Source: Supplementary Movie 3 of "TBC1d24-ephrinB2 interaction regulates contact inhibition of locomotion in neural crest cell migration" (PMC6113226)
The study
The authors work with cranial neural crest (CNC) cells of Xenopus embryos. They deplete proteins with morpholinos (MO), add back normal or mutant versions as RNA, and test effects on cell migration, cell contacts and E-cadherin trafficking.

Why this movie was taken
To follow the small GTPase Rab35 and E-cadherin together in live CNC cells. MOs and RNAs were injected into one blastomere (D.1.2) at the 16-cell stage; CNC tissue was dissected at stage 20 and plated on fibronectin. Green: GFP-Rab35. Red: Clip-tagged E-cadherin, labelled for 1 h before plating with a dye that cannot enter cells, so it marks protein exposed at the surface during labelling. Rows, as labelled: control MO; ephrinB2 MO; ephrinB2 MO + normal ephrinB2; ephrinB2 MO + ephrinB2-Δ4 (a C-terminal deletion mutant). Columns, unlabelled, appear to be green, red and merge (overlap yellow). Confocal, one frame per 2 s; no clock or scale bar seen in the frames supplied.

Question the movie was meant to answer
Where are Rab35 and E-cadherin in CNC cells, and does their overlap depend on ephrinB2 or its C-terminus?

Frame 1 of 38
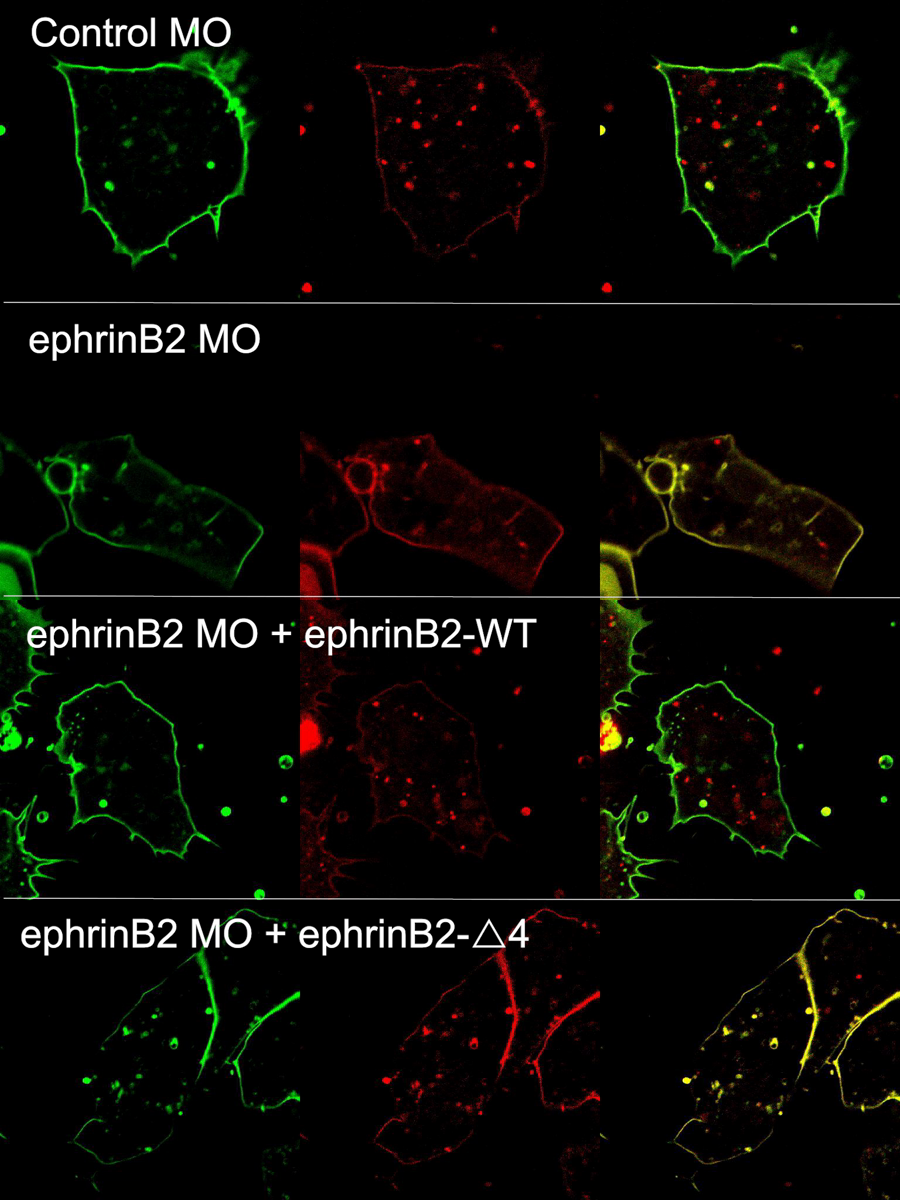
These cranial neural crest cells must lower adhesion and separate after contact to migrate as a dispersing stream. E-cadherin opposes that: it is endocytosed, then either degraded or recycled to the surface. In other cells, active GTP-bound Rab35 promotes cadherin recycling, and TBC1d24, a TBC-domain protein, is thought to switch Rab35 off. The experiment probes whether ephrinB2, through its C-terminus, provides this brake, probably by engaging TBC1d24.

In the control cell, Rab35 lies mainly along the plasma membrane, while the surface-labelled E-cadherin is mostly in internal puncta and faint at the edge. Because the dye cannot enter cells, those puncta most likely hold cadherin internalised since labelling began. Few contain obvious Rab35. The cell rescued with normal ephrinB2 shows the same separation.

Without ephrinB2, both proteins share the cell edge, a large ring-shaped membrane near a neighbour and small internal structures. With ephrinB2-Δ4 they also coincide on many vesicles and along a strong cell–cell border, so the truncated protein has not restored separation here. This fits cadherin entering a Rab35 recycling route, but one frame cannot show direction of transport. The nearly identical channels in these two rows could also include bleed-through, and contacts differ between the cells.

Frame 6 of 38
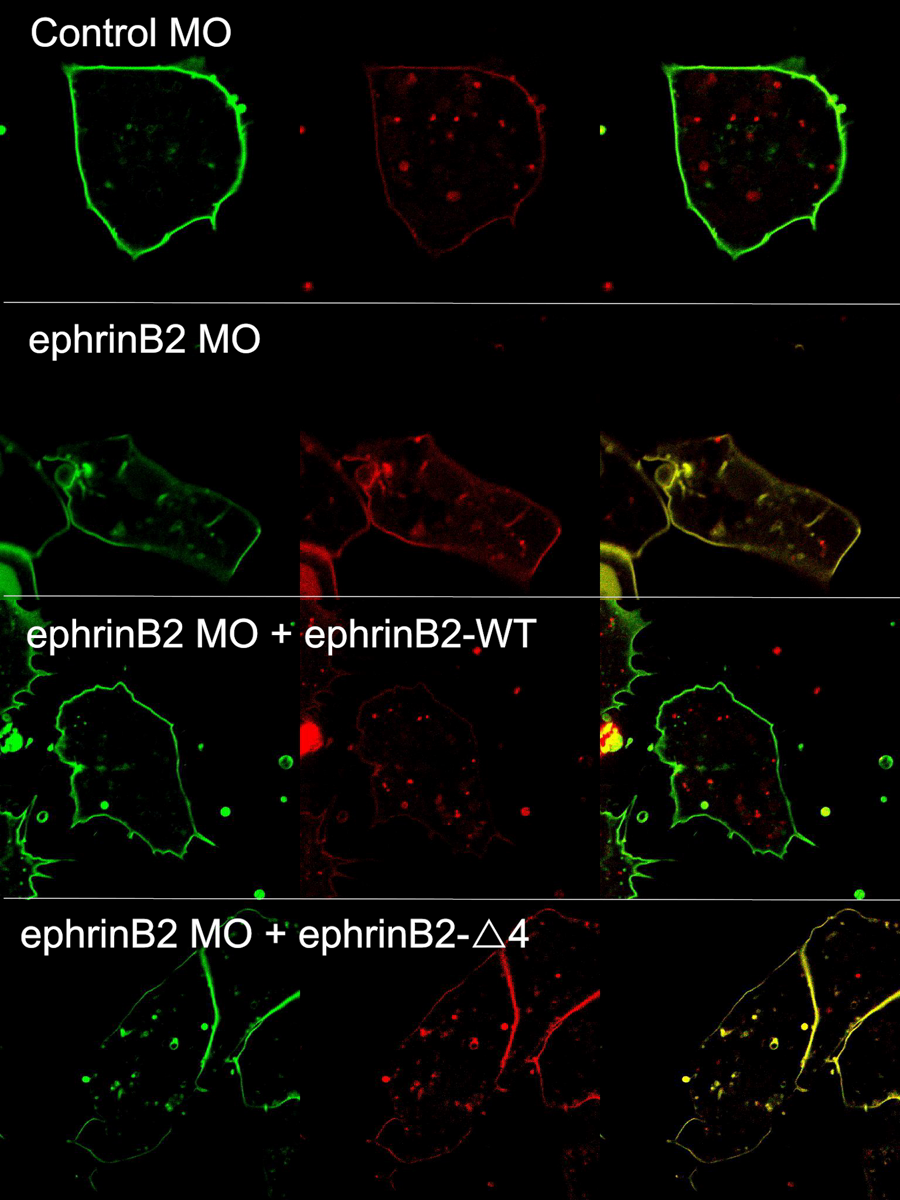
Without ephrinB2, the cell is withdrawing a rounded bulge of membrane that carries both Rab35 and E-cadherin. The ring lies on the outer side of the cell margin, in the gap facing the neighbour. Its lumen shrinks steadily to about a sixth of its area in roughly 8 s, while bright short processes at its base become more prominent. It is probably a bleb cut in cross-section, with its slack membrane folding up at the base. A vesicle trapped between the cells or a fold leaving the optical section would look similar, and nothing here shows cadherin recycling. A few cadherin puncta in this cell lack Rab35, so overlap is incomplete and the cadherin dye is not simply leaking into the Rab35 channel; leakage the other way remains possible.

In the Δ4 cell, a large double-positive vesicle that touched the cell–cell border moves along it and away from it. This could be newly internalised membrane leaving the contact, although its formation was not seen.

The control cell withdraws a thin lamella and its outline smooths. Its two double-positive puncta fade, but particles outside the cell also vary in brightness, so focus drift may explain this. The normal-ephrinB2 rescue keeps its separation.

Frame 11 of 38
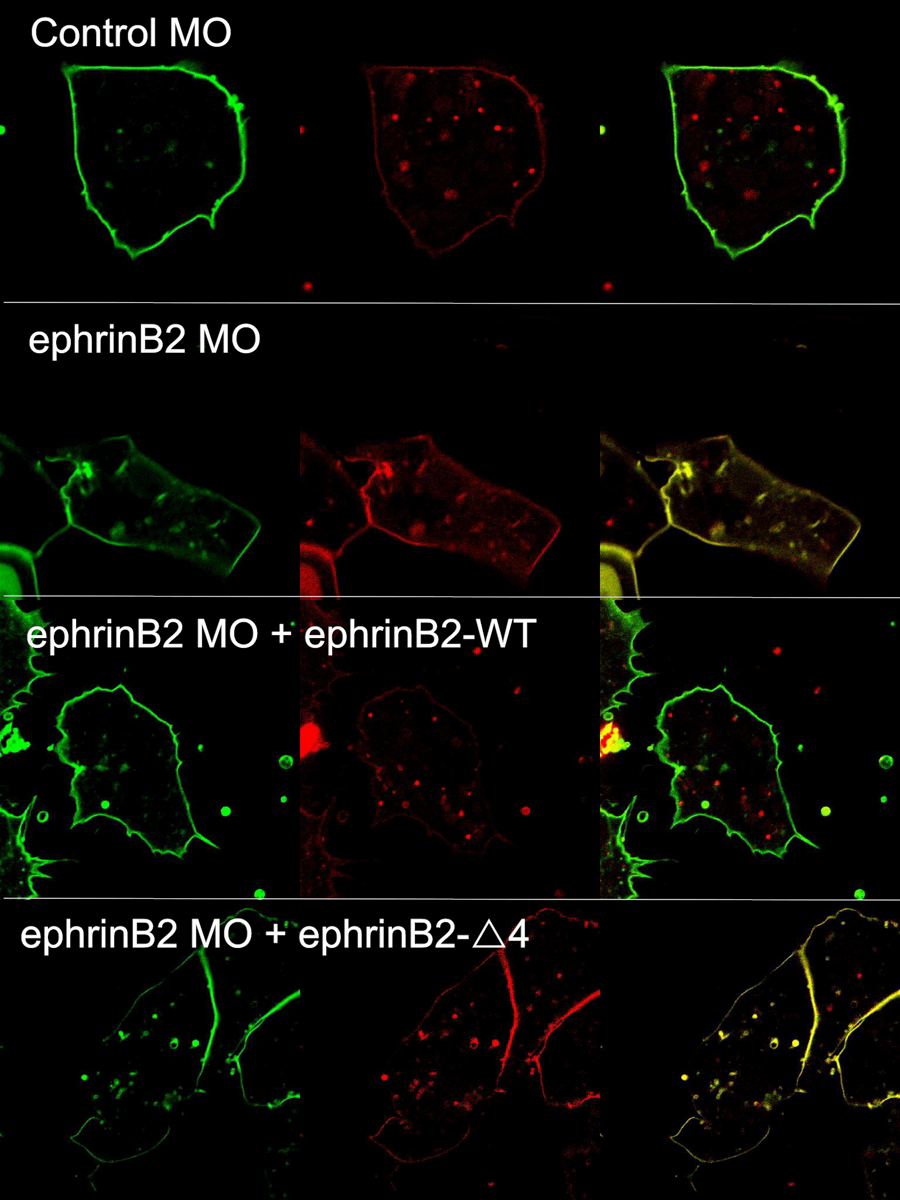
Without ephrinB2, the cell finishes withdrawing the rounded bulge that carries Rab35 and E-cadherin. Its open lumen closes within 2 s. A hazy disc remains against the outside of the membrane, probably the cap of the bulge grazing the optical section, and fades over the next 4–6 s. The margin is then brighter and more wavy, and the double-positive processes persist at its base. Because the disc shrinks on the outer side with empty space around it, this is more like a retracting bleb than an internal vacuole fusing with the surface. Blebs are thought to retract when a cortex re-forms inside them and pulls the attached membrane back [PMC4632591], and the surplus would gather in folds; the cortex is not labelled. A straight tubule-like structure near this cell's free end shortens and bends.

In the Δ4 cell, the large double-positive vesicle keeps moving inward from the contact and comes to lie beside a ring-shaped vesicle. Both proteins stay on it, as expected of one carrier, though bleed-through would look the same.

In the normal-ephrinB2 rescue, cadherin puncta reposition, still mostly without Rab35, so these compartments are mobile but distinct. The control cell's internal Rab35 spots dim while its cadherin puncta persist.

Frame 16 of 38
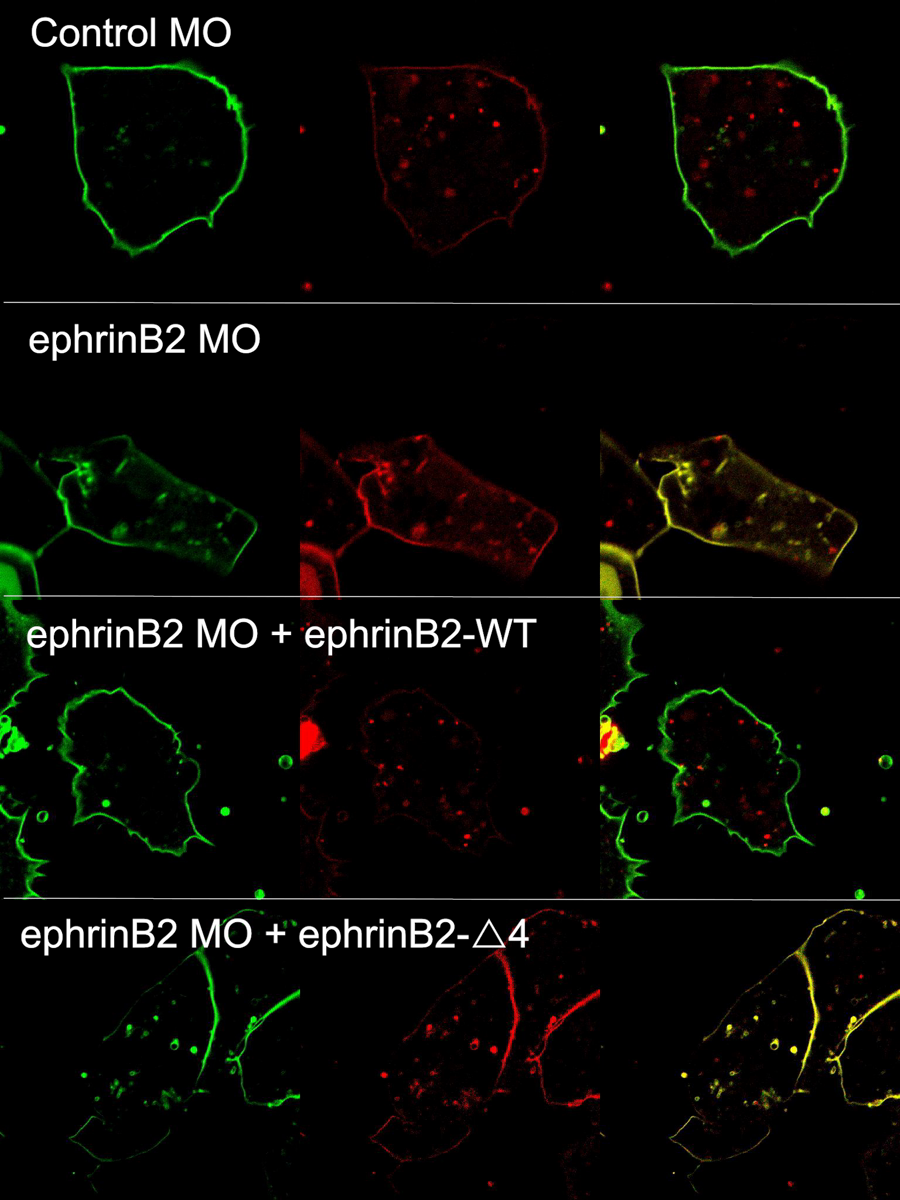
The cell rescued with normal ephrinB2 pushes out a bleb along its free side. A small rounded bulge appears about 4 s into the interval, roughly doubles in the next image and then hardly grows. That jump coincides with sudden dimming of particles outside the cell and a change in the neighbour's processes, so a focus shift or short gap makes the growth rate uncertain. Such blebs usually form where membrane detaches from the actin cortex and pressure inflates it, which fits the smooth outline, although actin is not labelled. Rab35 on the bleb rim is less than half as bright as on the adjoining edge, as expected if existing membrane is unfolding or stretching. E-cadherin is barely detectable on the rim, and internal puncta still mostly lack Rab35.

Without ephrinB2, the wavy margin near the neighbour begins to bulge outward into the space left by the withdrawn ring, still carrying both proteins. The curved structure near the free end gives way to scattered spots, perhaps by tubule fragmentation or movement out of focus. The Δ4 cell keeps its double-positive vesicles and border.

In the control, internal Rab35 spots become clearer again, so their earlier dimming was probably movement through the focal plane, not loss.

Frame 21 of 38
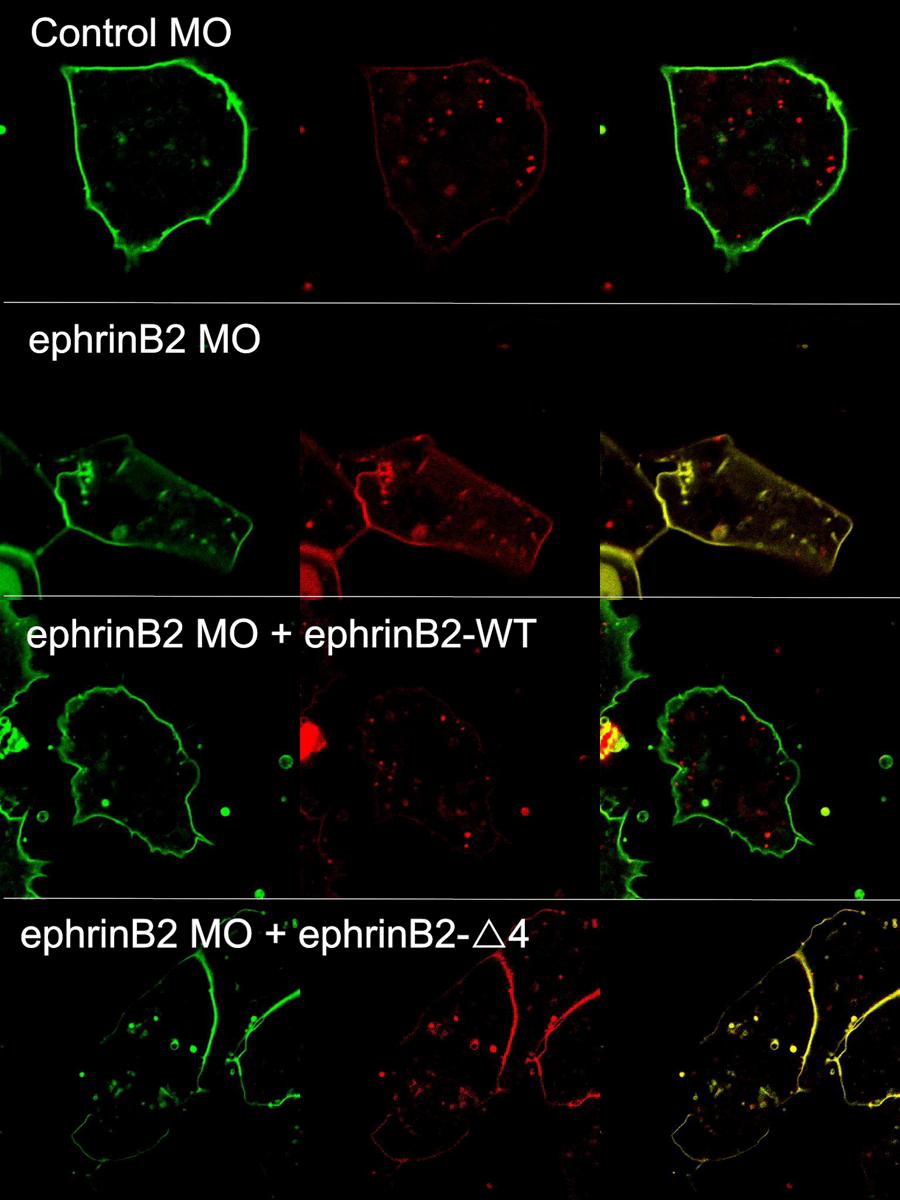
The control cell pushes a new protrusion from one pointed corner. Rab35-positive membrane there thickens into a broad, ruffled patch within about 4 s and extends thin processes by about 6–8 s. Actin polymerisation probably drives it, since the shape is irregular and pointed rather than a smooth bleb, but actin is not labelled. E-cadherin stays faint along the protrusion, so the Rab35 signal may simply reflect extra or folded membrane. Near another edge, several cadherin puncta gather and brighten without Rab35. They may be endosomes clustering or moving into focus; none visibly fuses with the surface.

In the normal-ephrinB2 rescue, the bleb stops growing and persists, and a small cadherin punctum without Rab35 appears inside it. Internal compartments can therefore enter the bleb, although its rim gains no visible cadherin.

Without ephrinB2, the double-positive processes by the contact become a clearer comb-like array beside the bulging margin, which suggests stable membrane folds or tubules rather than brief carriers. At the free end, a double-positive rod comes to lie against the cell edge. In the Δ4 cell, a diffuse double-positive cluster near the end of the contact resolves into a V-shaped structure, perhaps folded membrane; the overlap elsewhere is unchanged.

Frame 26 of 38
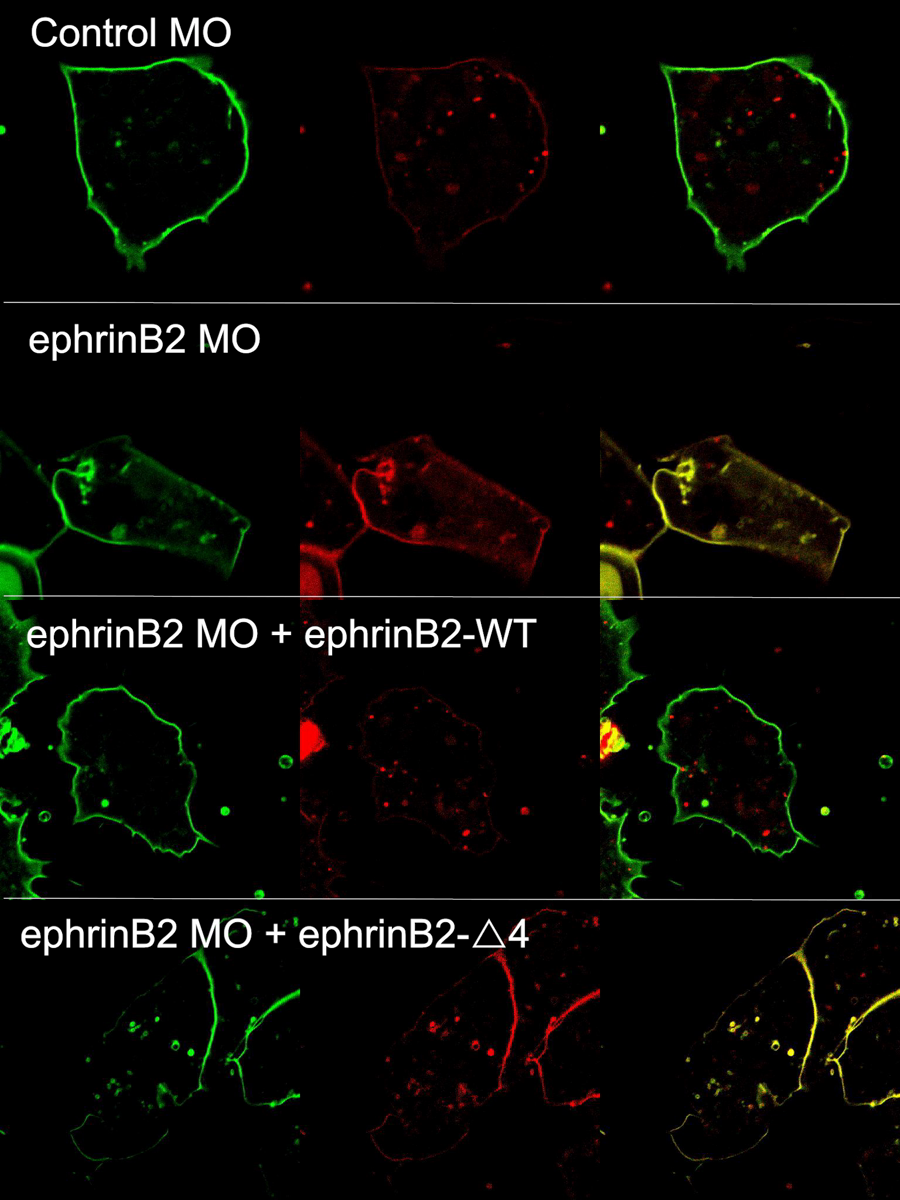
The cell rescued with normal ephrinB2 is starting to retract its bleb. The bulge holds its height at first, then loses about a fifth of it, mainly in the last 4 s, and its Rab35-lined rim becomes more jagged. Blebs usually retract when an actin-myosin cortex re-forms beneath the membrane, although neither protein is labelled. A cadherin punctum without Rab35 now lies at the bleb's base.

Without ephrinB2, the contact margin rounds into a smooth arch that pushes further toward the neighbour, carrying both proteins beside the persistent comb. At the opposite free end, the double-positive rod joins the edge, and the membrane kinks and draws inward there, leaving a small knob at the corner. A fold or tubule pulling on the surface would look like this; a carrier fusing is possible but not shown.

In the control, a stub of Rab35-positive membrane lengthens into the cytoplasm without cadherin and loses its visible link to the edge, either pinching off or leaving focus at its neck. A Rab35-positive sheet spreads from the nearby corner. The cadherin cluster disperses, and one punctum lies compact at the edge, so docking is possible but fusion is not shown. The foot becomes short and broad-tipped. The Δ4 cell keeps its overlap.

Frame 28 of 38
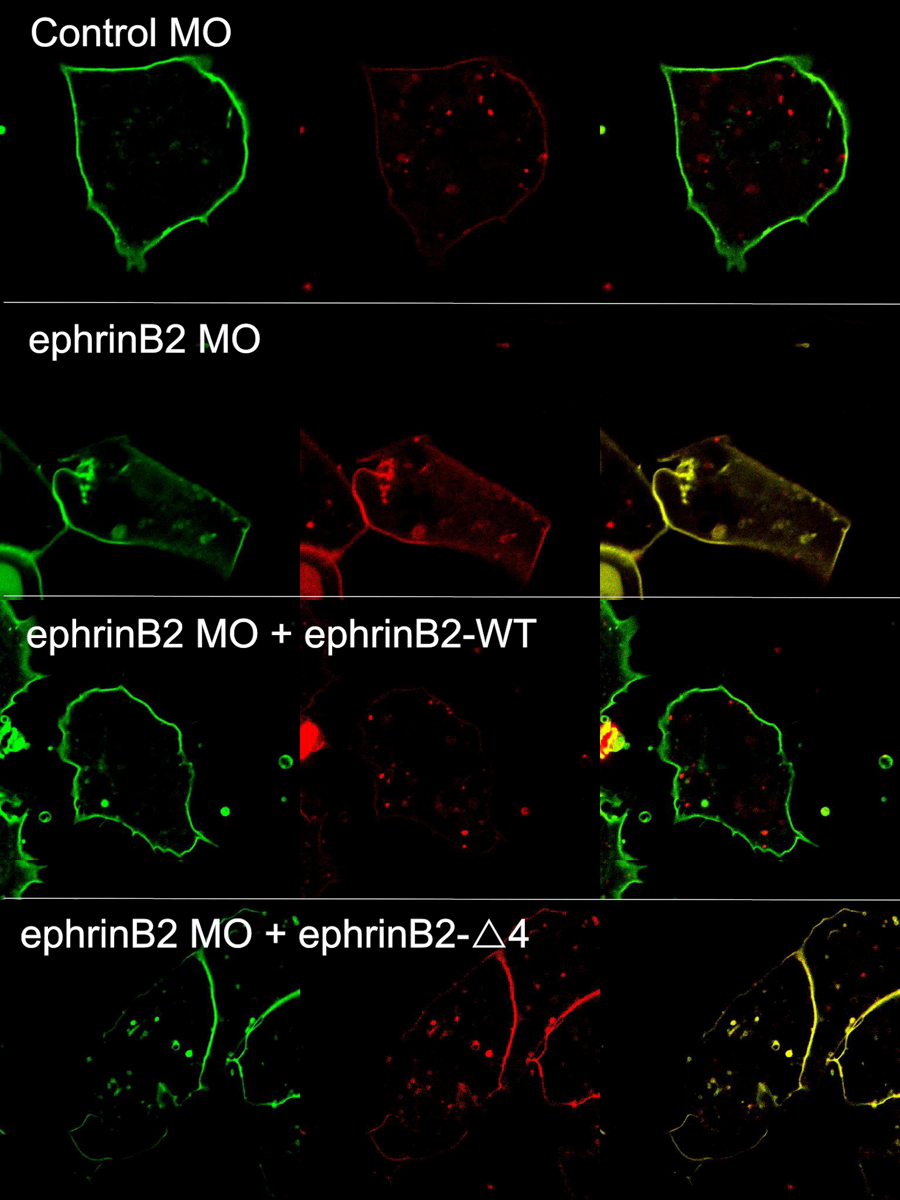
The control cell's cadherin punctum at the Rab35-positive edge has become fainter within 2 s. It could have fused and spread its cadherin into the membrane, but the cell edge does not brighten nearby. Movement away or out of focus is at least as likely, especially as internal Rab35 spots also dim again. Docking is therefore unconfirmed. The separate Rab35-positive rod stays just inside the edge, free of cadherin, and the foot changes little.

In the normal-ephrinB2 rescue, the bleb is partly withdrawn, still standing about two-thirds of its peak height beyond the original edge, with a more jagged Rab35-lined rim. This fits membrane crumpling as a cortex tightens. On the opposite flank, facing the neighbour, the edge thickens and becomes beaded, and short Rab35-positive threads appear just inside it, perhaps folds of slack membrane. Cadherin puncta remain mostly separate from Rab35.

Without ephrinB2, the double-positive arch and the tapering comb beside it hold their shape, so they are steadier than the rounded bulge that was withdrawn earlier. The Δ4 cell's overlapping vesicles and border change little.

